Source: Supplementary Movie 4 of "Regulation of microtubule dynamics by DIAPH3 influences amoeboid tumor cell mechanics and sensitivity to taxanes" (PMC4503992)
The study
The authors reduce the formin DIAPH3 with shRNA in human tumour cell lines and examine the microtubule cytoskeleton, the forces cells exert and the response to microtubule-targeting drugs.

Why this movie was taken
It is part of the live imaging of microtubules. DU145 human prostate cancer cells, here most likely silenced for DIAPH3, were infected with CellLight emGFP-tubulin, so the grey signal is fluorescent tubulin; no other marker is described. No drug treatment is stated. Single panel, spinning disc confocal, 100x oil objective. One frame every 3 s, 41 frames, about 2 min. Scale bar 10 µm. No clock is printed.

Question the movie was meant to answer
How do microtubules, seen with fluorescent tubulin, behave over time in these cells, for comparison with control shRNA cells?

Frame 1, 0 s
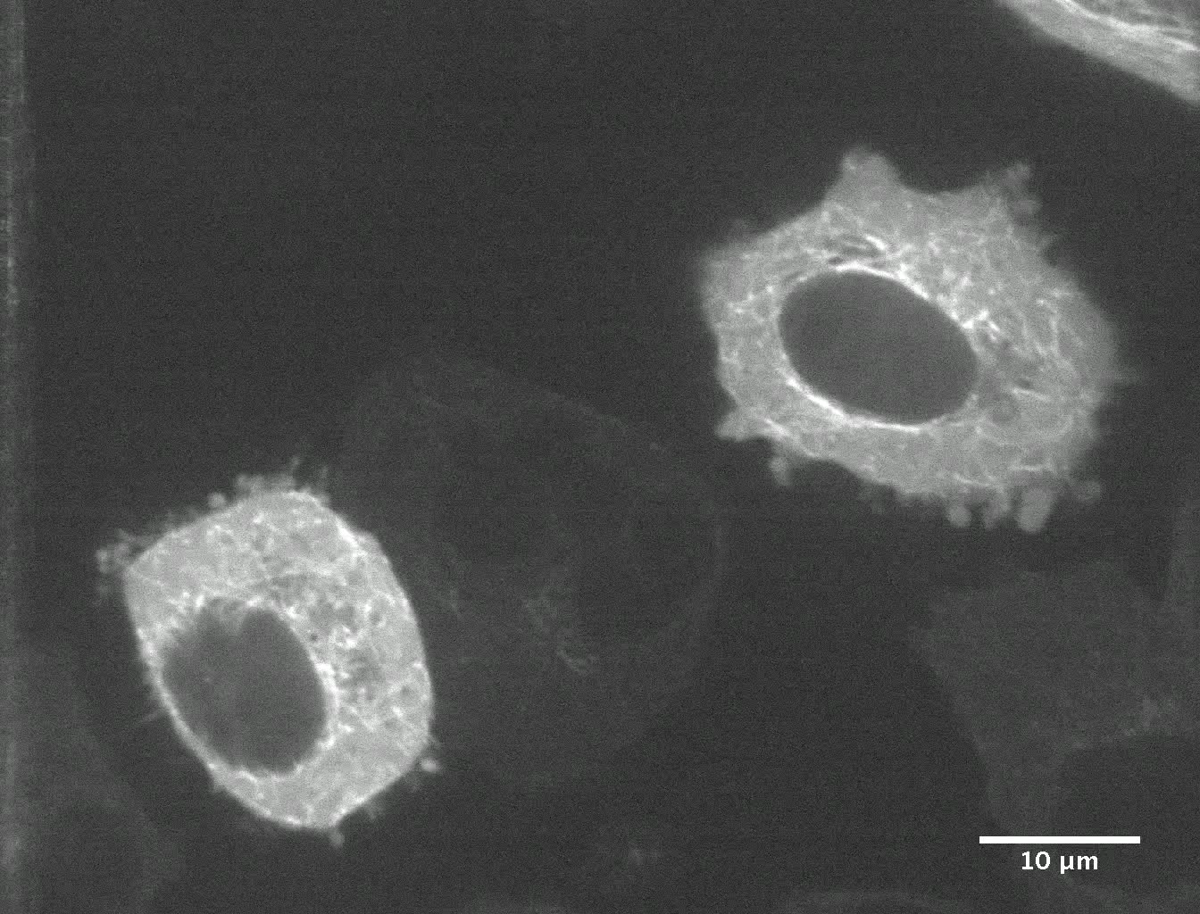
These DU145 cells carry tubulin as two exchanging pools: soluble dimers and microtubules, whose ends normally grow and shrink by adding or losing dimers within seconds to minutes, organising organelles and supporting cell shape. DIAPH3 is a formin that assembles actin filaments, and related diaphanous formins also stabilise microtubules in other cells. With DIAPH3 most likely silenced here, the movie probes how that array behaves without it; any effect has to be judged against the control cells.

Both well-labelled cells are in interphase, since their intact nuclei exclude emGFP-tubulin and no spindle is present. Their microtubules are short-looking, curved segments, densest around the nucleus, where they form a bright rim in the upper cell. A strong diffuse haze between them suggests much unpolymerised tubulin, although overexpression and out-of-focus filaments in these compact cells would add to it. Small dark cytoplasmic spots are probably vesicles or other organelles excluding tubulin. Knobs and thin projections at the margins contain tubulin signal but no clear filaments; the rounded ones look like blebs, consistent with the blebbing, amoeboid behaviour reported after DIAPH3 loss in this line. The neighbour at the corner instead holds long, parallel microtubules along its edge, so array organisation varies between cells. Dim neighbours probably express little reporter. Dynamics cannot be read from one frame.

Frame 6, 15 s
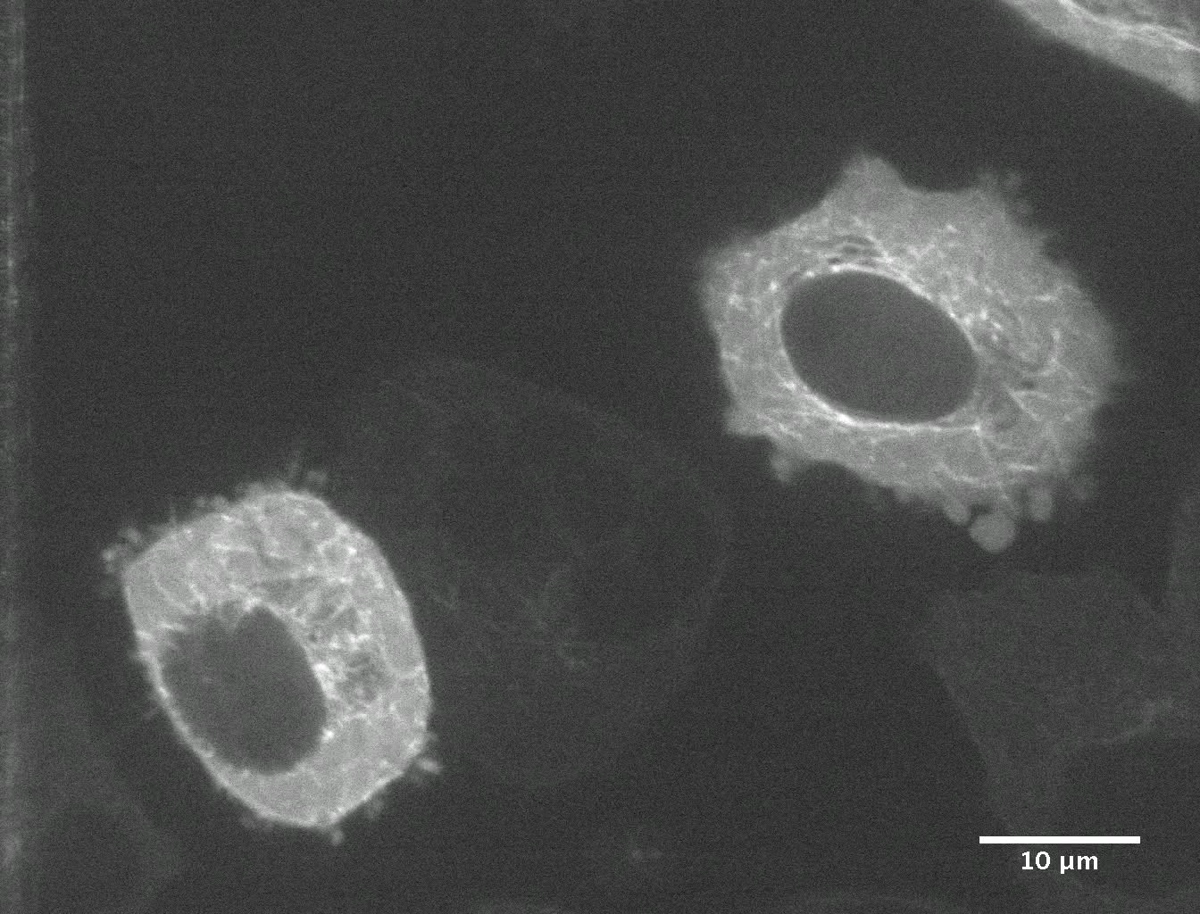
The upper cell is actively blebbing. Along its lower margin a smooth, round protrusion appears between 9 and 12 s and reaches nearly 3 µm across by 15 s, while the large bleb beside it shrinks. This supports the earlier bleb reading. Such speed fits cytosol pushed by actomyosin pressure through a spot where membrane has come off the actin cortex; in other cells, a rebuilt cortex then pulls the bleb back. The new bleb's even tubulin signal suggests that soluble dimers flow in with the cytosol, without microtubule growth driving it. DIAPH3 loss could weaken the cortex, but this needs the control cells.

Inside both cells the microtubules bend and shift within seconds. In the lower cell, the dotted pattern above and beside the nucleus gives way to longer, straighter segments. Growth or sliding could do this, but so could filaments moving into focus, so polymerisation is not established. The nuclei hardly move, and the lower one keeps its notch.

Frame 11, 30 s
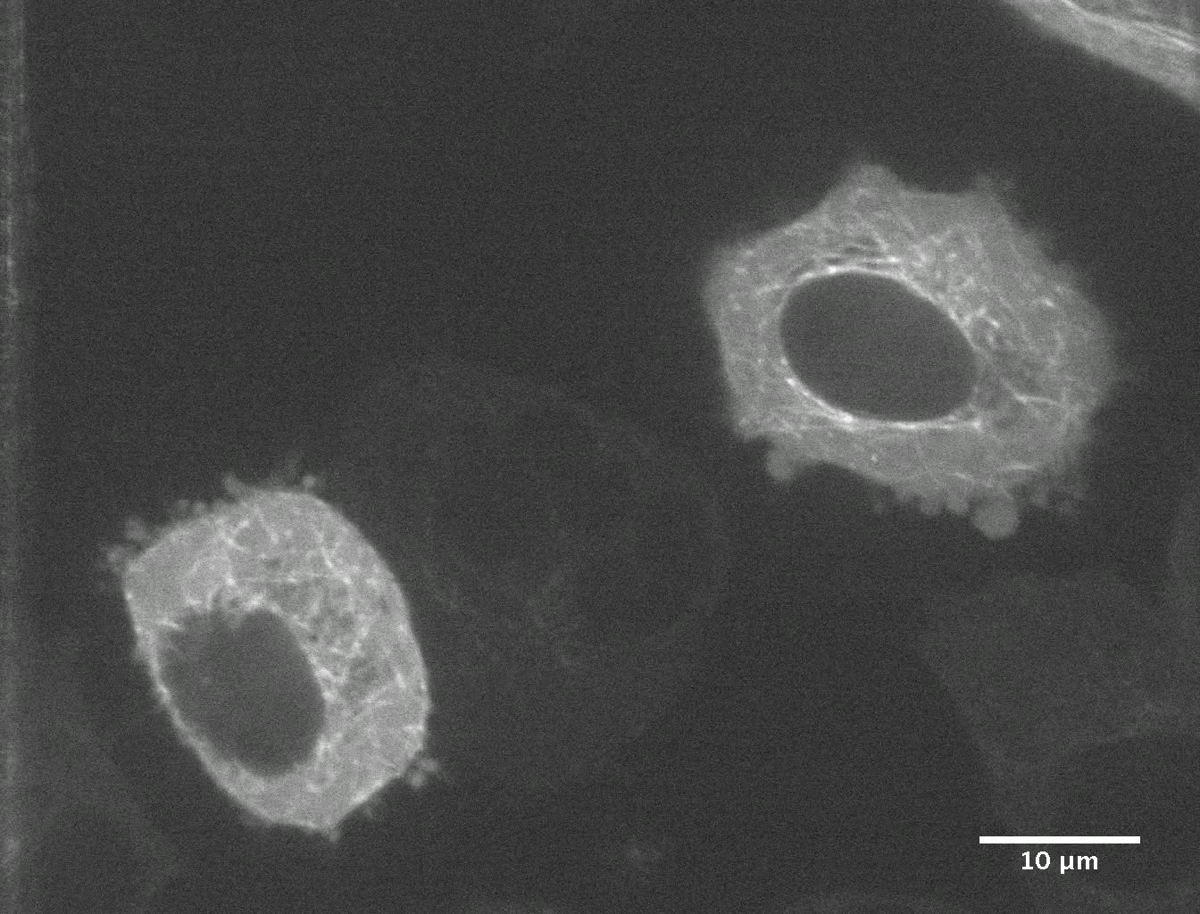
The upper cell's large bleb has passed from expansion to slow retraction. It inflated within about 3 s, but over these 15 s it moves only about 1 µm back toward the cell body and keeps nearly its full width. This asymmetry fits fast, pressure-driven filling followed by a rebuilt actomyosin cortex pulling the membrane in, though the cortex is unlabelled. Small blebs persist along both cells' margins, so the cortex remains under tension.

In the lower cell, a microtubule or thin bundle about 7 µm long lies straight across the cytoplasm above the nucleus from about 18 s. A longer arc followed much the same path at 6 to 9 s, so straightening of an existing filament explains it at least as well as new growth. By 27 to 30 s its outer part breaks into bright pieces, while a fainter straight stretch nearer the nucleus remains. Disassembly or drift out of the optical section could explain the loss. It shows that the short segments noted earlier are partly pieces of longer filaments cut by the focal plane. The upper cell's curved filaments beside the nucleus also rearrange, while its perinuclear rim persists, suggesting a more stable or better anchored population. The strong diffuse haze remains, with no sign of net polymerisation.

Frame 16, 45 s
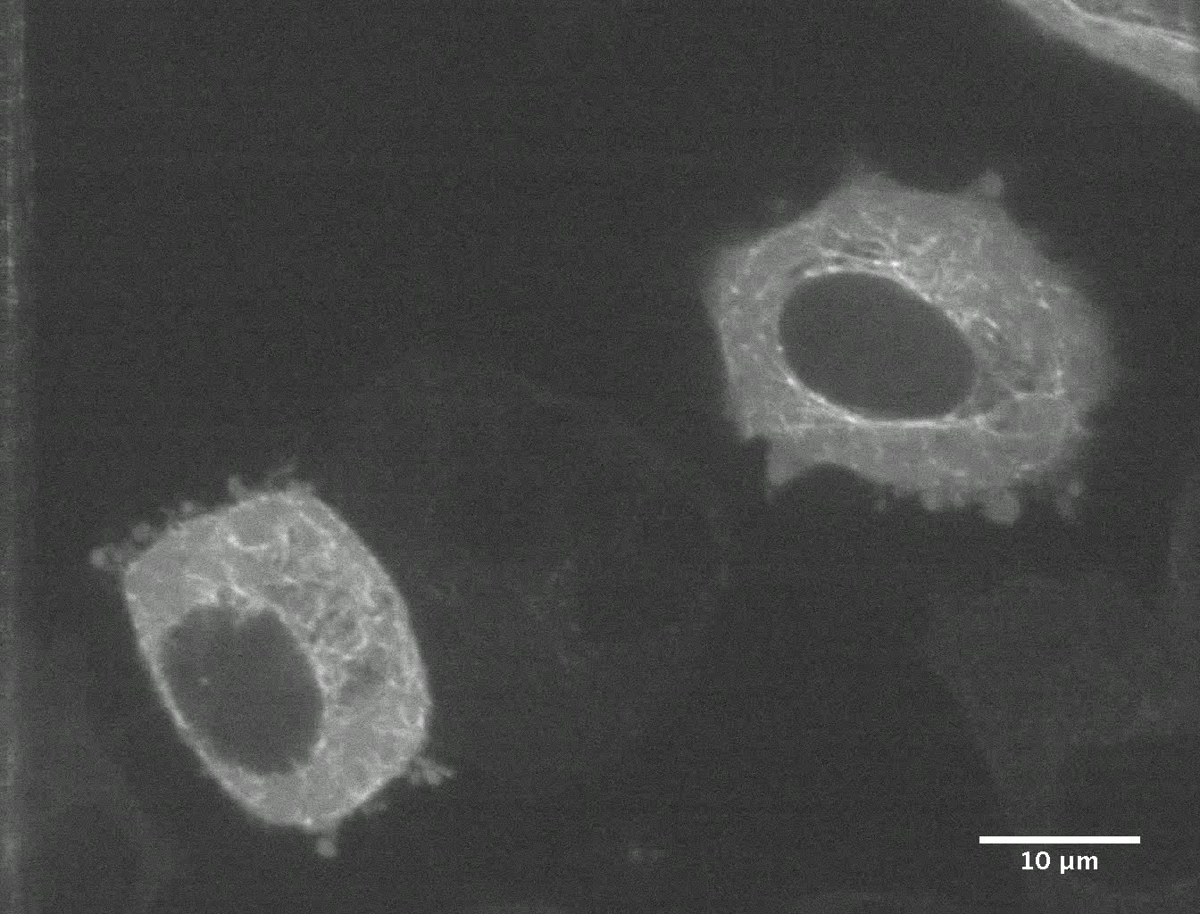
Both cells keep blebbing, but individual blebs are at different stages, so pressure is being released at local weak points rather than by whole-cell contraction. In the upper cell, the large bleb shrinks from nearly 3 µm to a little over 2 µm across, continuing its slow retraction, while a small knob emerges on the opposite margin by about 39 s. Farther along the same margin as the large bleb, a rounded protrusion becomes pointed, perhaps because the recovering cortex pulls against a membrane attachment. The lower cell extends a knob at its upper corner by 39 s and another at its lower tip by 42 to 45 s. None contains a resolved microtubule, again arguing against growth driving them.

Straight filaments beside the upper nucleus run on past it almost to the cell's flank, together spanning about 14 µm, so the perinuclear rim includes long microtubules sweeping past the nucleus. A filament on the nucleus's other side takes on a bent, angular path. Above the lower nucleus, part of the straight filament seen earlier stays in place until about 42 s, while segments around it curve. Such bending probably reflects motor or cortical forces on flexible, anchored microtubules, though focal shifts could contribute. The rim and diffuse haze persist, so no net disassembly is evident.

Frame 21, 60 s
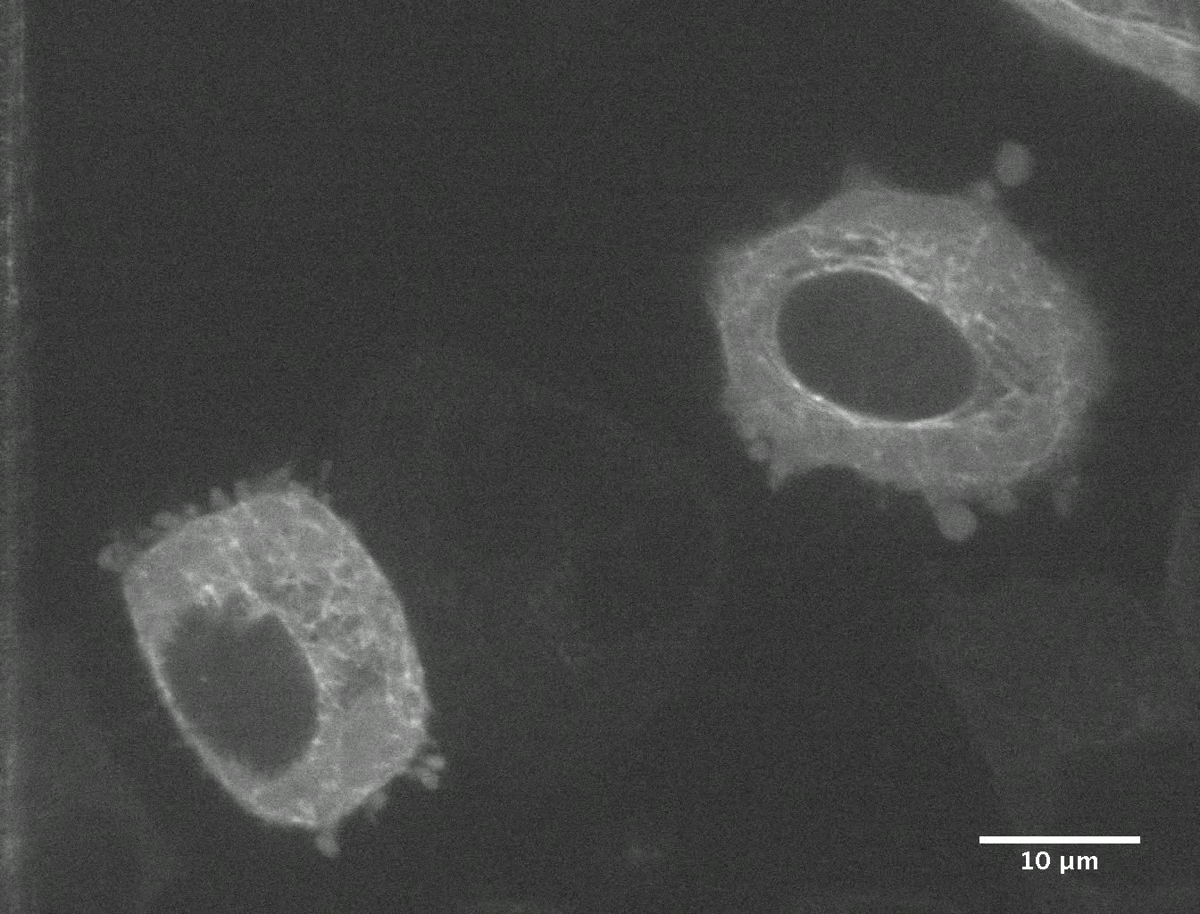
The upper cell starts three new blebs, showing that its cortex keeps failing at fresh sites. At the tip of the knob noted earlier, a faint bud at 48 s becomes a sphere a little over 2 µm across by 51 s, then stays nearly constant. Pressure probably drove cytosol through the knob and lifted membrane at its tip. DIAPH3 silencing is reported to promote shedding of vesicles 1 to 10 µm across in DU145 cells (PMC4484459), but this sphere holds its position beside the knob, so it is probably still attached by a narrow neck. On the opposite margin, a bud at 51 s reaches about 2.5 µm by 54 s while the older bleb beside it keeps shrinking, repeating the fast-filling, slow-retraction pattern. The third, just over 1 µm across, stands out by 57 s next to the pointed protrusion. All three carry diffuse tubulin but no resolved filament.

In the upper cell, the long filaments that ran past the nucleus to the flank fade, but the perinuclear rim they joined persists. The lower cell's curved segments become a finer mesh; turnover, bending and focal drift all remain possible.

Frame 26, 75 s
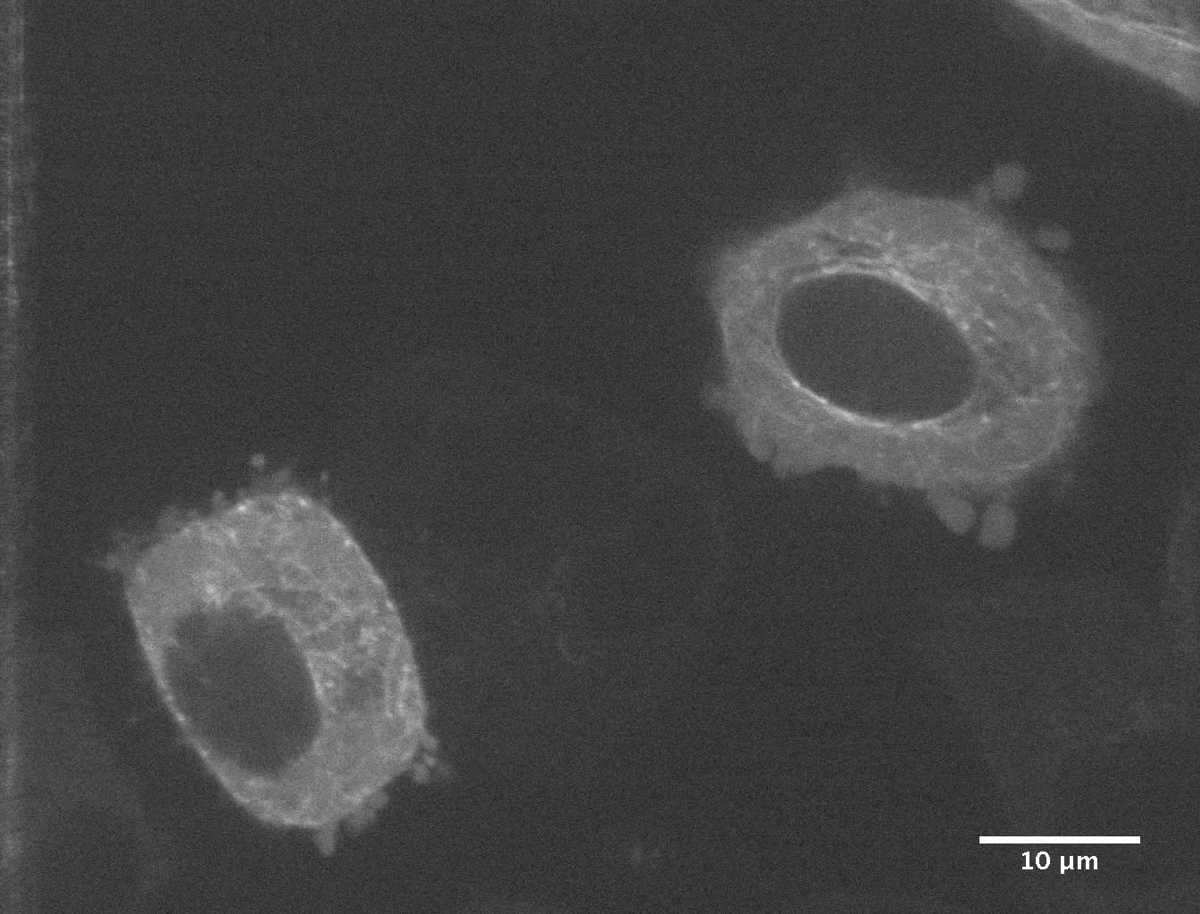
The upper cell re-blebs at a used site and also opens new weak points. The bleb that filled at 12 to 15 s has almost gone by 63 s; at 66 s a new one, about 2 µm across, bulges from the same place and reaches about 2.5 µm by 69 s. Its cortex has therefore failed again at the end of retraction, as reported in other cells where a contracting bleb cortex can launch a consecutive bleb (PMC9337749). The neighbouring bleb from 54 s begins to taper. Another small bleb emerges beside the sphere by 66 to 69 s, and one more starts on the flank facing the lower cell by 69 to 72 s, so weak sites are scattered as well as reused. The sphere beyond the knob moves about 1 µm back toward the cell, supporting attachment and retraction rather than shedding.

In the lower cell, the mesh beside the nucleus gives way to thin, straighter filaments, some reaching toward the lateral edge by 72 s, then becoming less distinct at 75 s. This echoes the transient filament seen earlier: long microtubules probably slide or tilt through the focal plane, though growth and shrinkage cannot be excluded. The blebs still lack resolved filaments, and the upper perinuclear rim persists.

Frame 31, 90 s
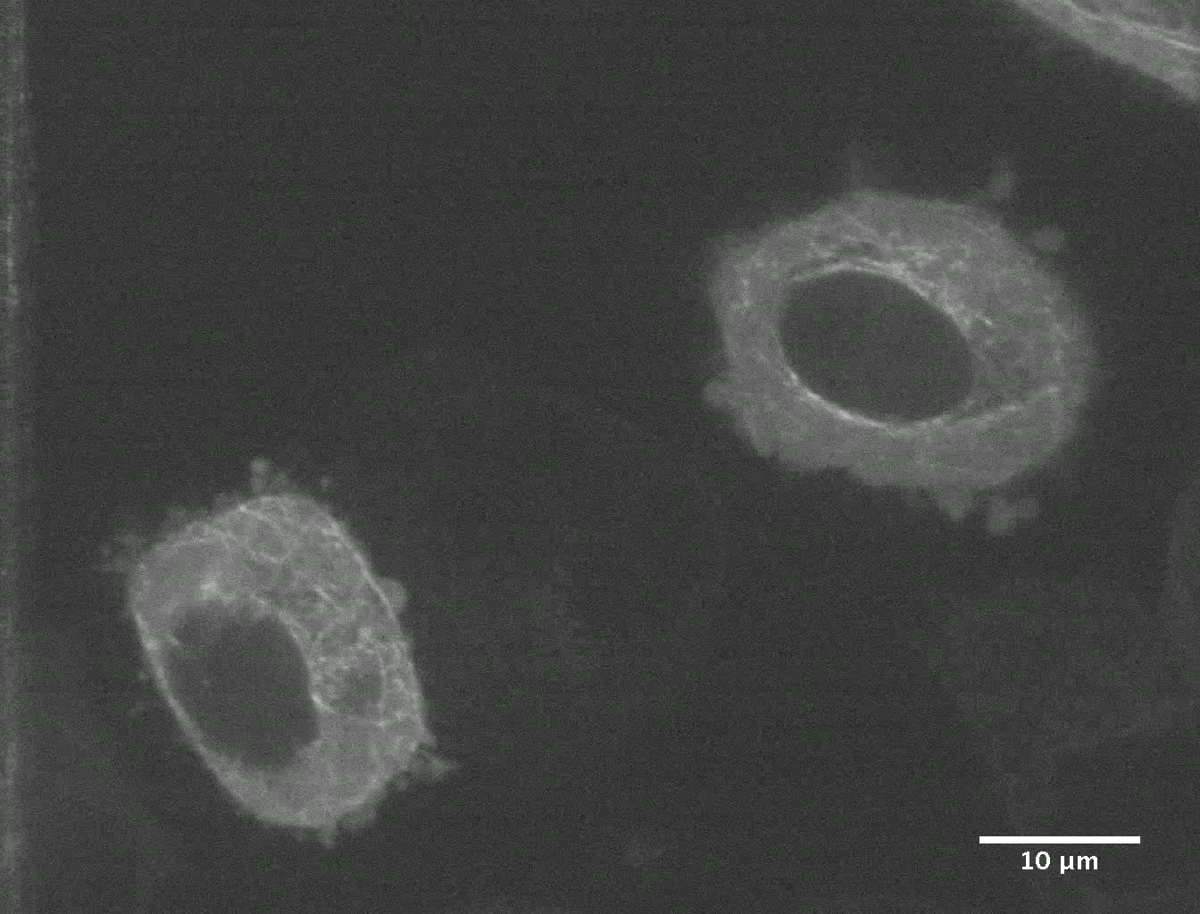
Both cells continue their bleb cycle, and the lower cell's smooth lateral flank now joins in. A bleb appears there by 87 s and is nearly 2 µm across at 90 s, so weak points also arise along a margin lined by microtubules. The upper cell enlarges a bleb on its side flank by 84 s, while the older of its two lower blebs narrows to a point, probably drawn in by recovering cortex. A small bud emerges beside the other at 90 s, suggesting that its surface has weakened again.

In the upper cell, a beaded, straightening line about 6 µm long links the nuclear rim to the periphery from 84 s. Existing segments were already near this path, so alignment or movement into focus is as plausible as growth. The lower cell's microtubules resolve into longer, curved strands, some bending around a dark region beside the nucleus, perhaps a large organelle or organelle cluster. The haze persists, so clearer filaments do not establish net polymerisation.

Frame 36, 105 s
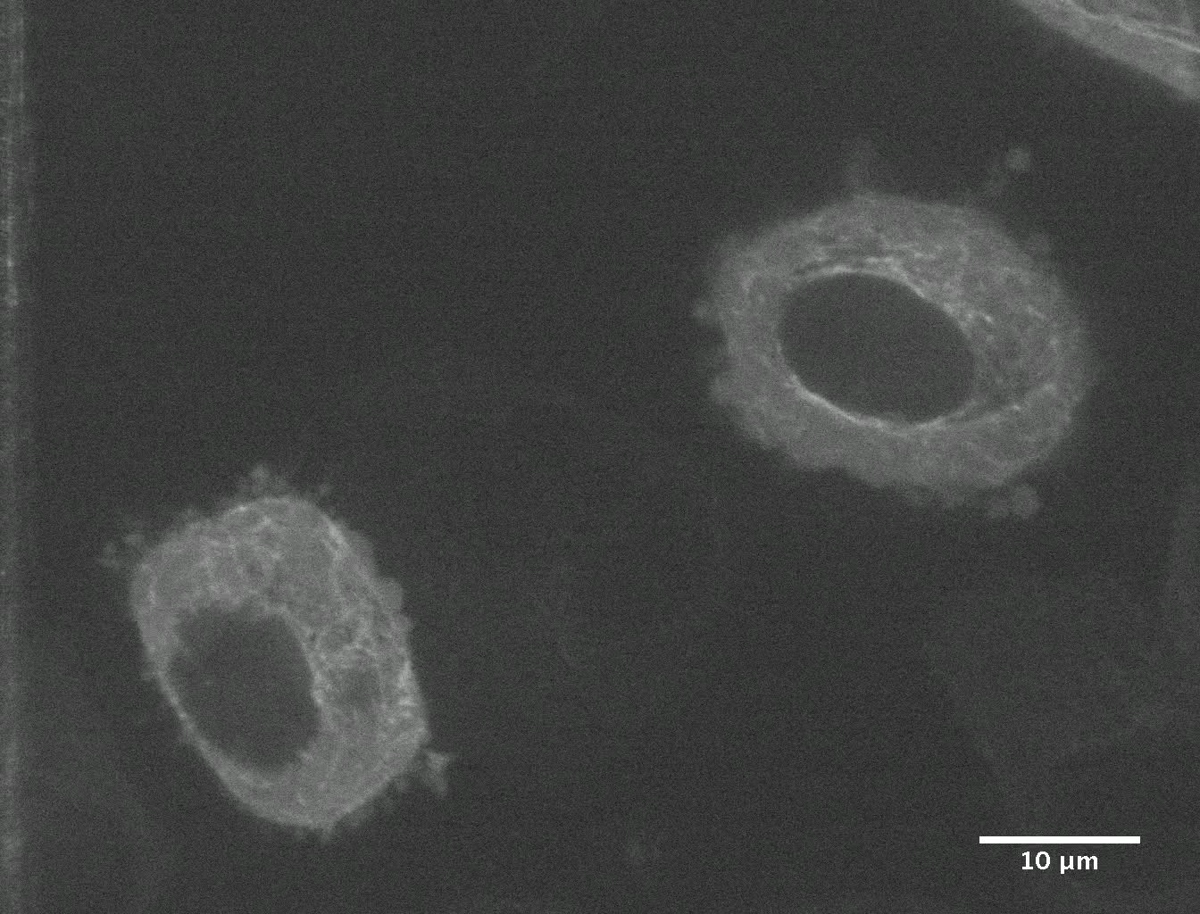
The upper cell absorbs older blebs while both cells still open new weak points. Its pointed lower bleb merges with the margin. In the neighbouring pair, the older bleb shrinks while the bud that arose beside it at 90 s fills to nearly 2 µm, so activity passes from one site to the next. On the flank facing the lower cell, another bud about 1.5 µm across appears by 96 s. The sphere beyond the knob has dwindled to a faint remnant by 99 s, and at 102 s a new small bud inflates about 2 µm farther out. The remnant stays visible behind it, so the sphere itself did not travel; a fresh bleb probably filled at the tip of the retracted one. Shedding is not shown. The lower cell's flank bleb keeps its size, and a second, smaller bud appears beside it by 99 to 102 s.

In the lower cell, a bright focus above the nucleus, with short filaments radiating from it at 93 s, fades by 102 s. It could be the centrosome or simply crossing microtubules leaving focus. The continuous filament along the lateral edge meanwhile breaks into dots and short pieces. Disassembly could do this, but the simultaneous change in the nearby mesh makes tilting or focal drift at least as likely. The upper perinuclear rim persists.

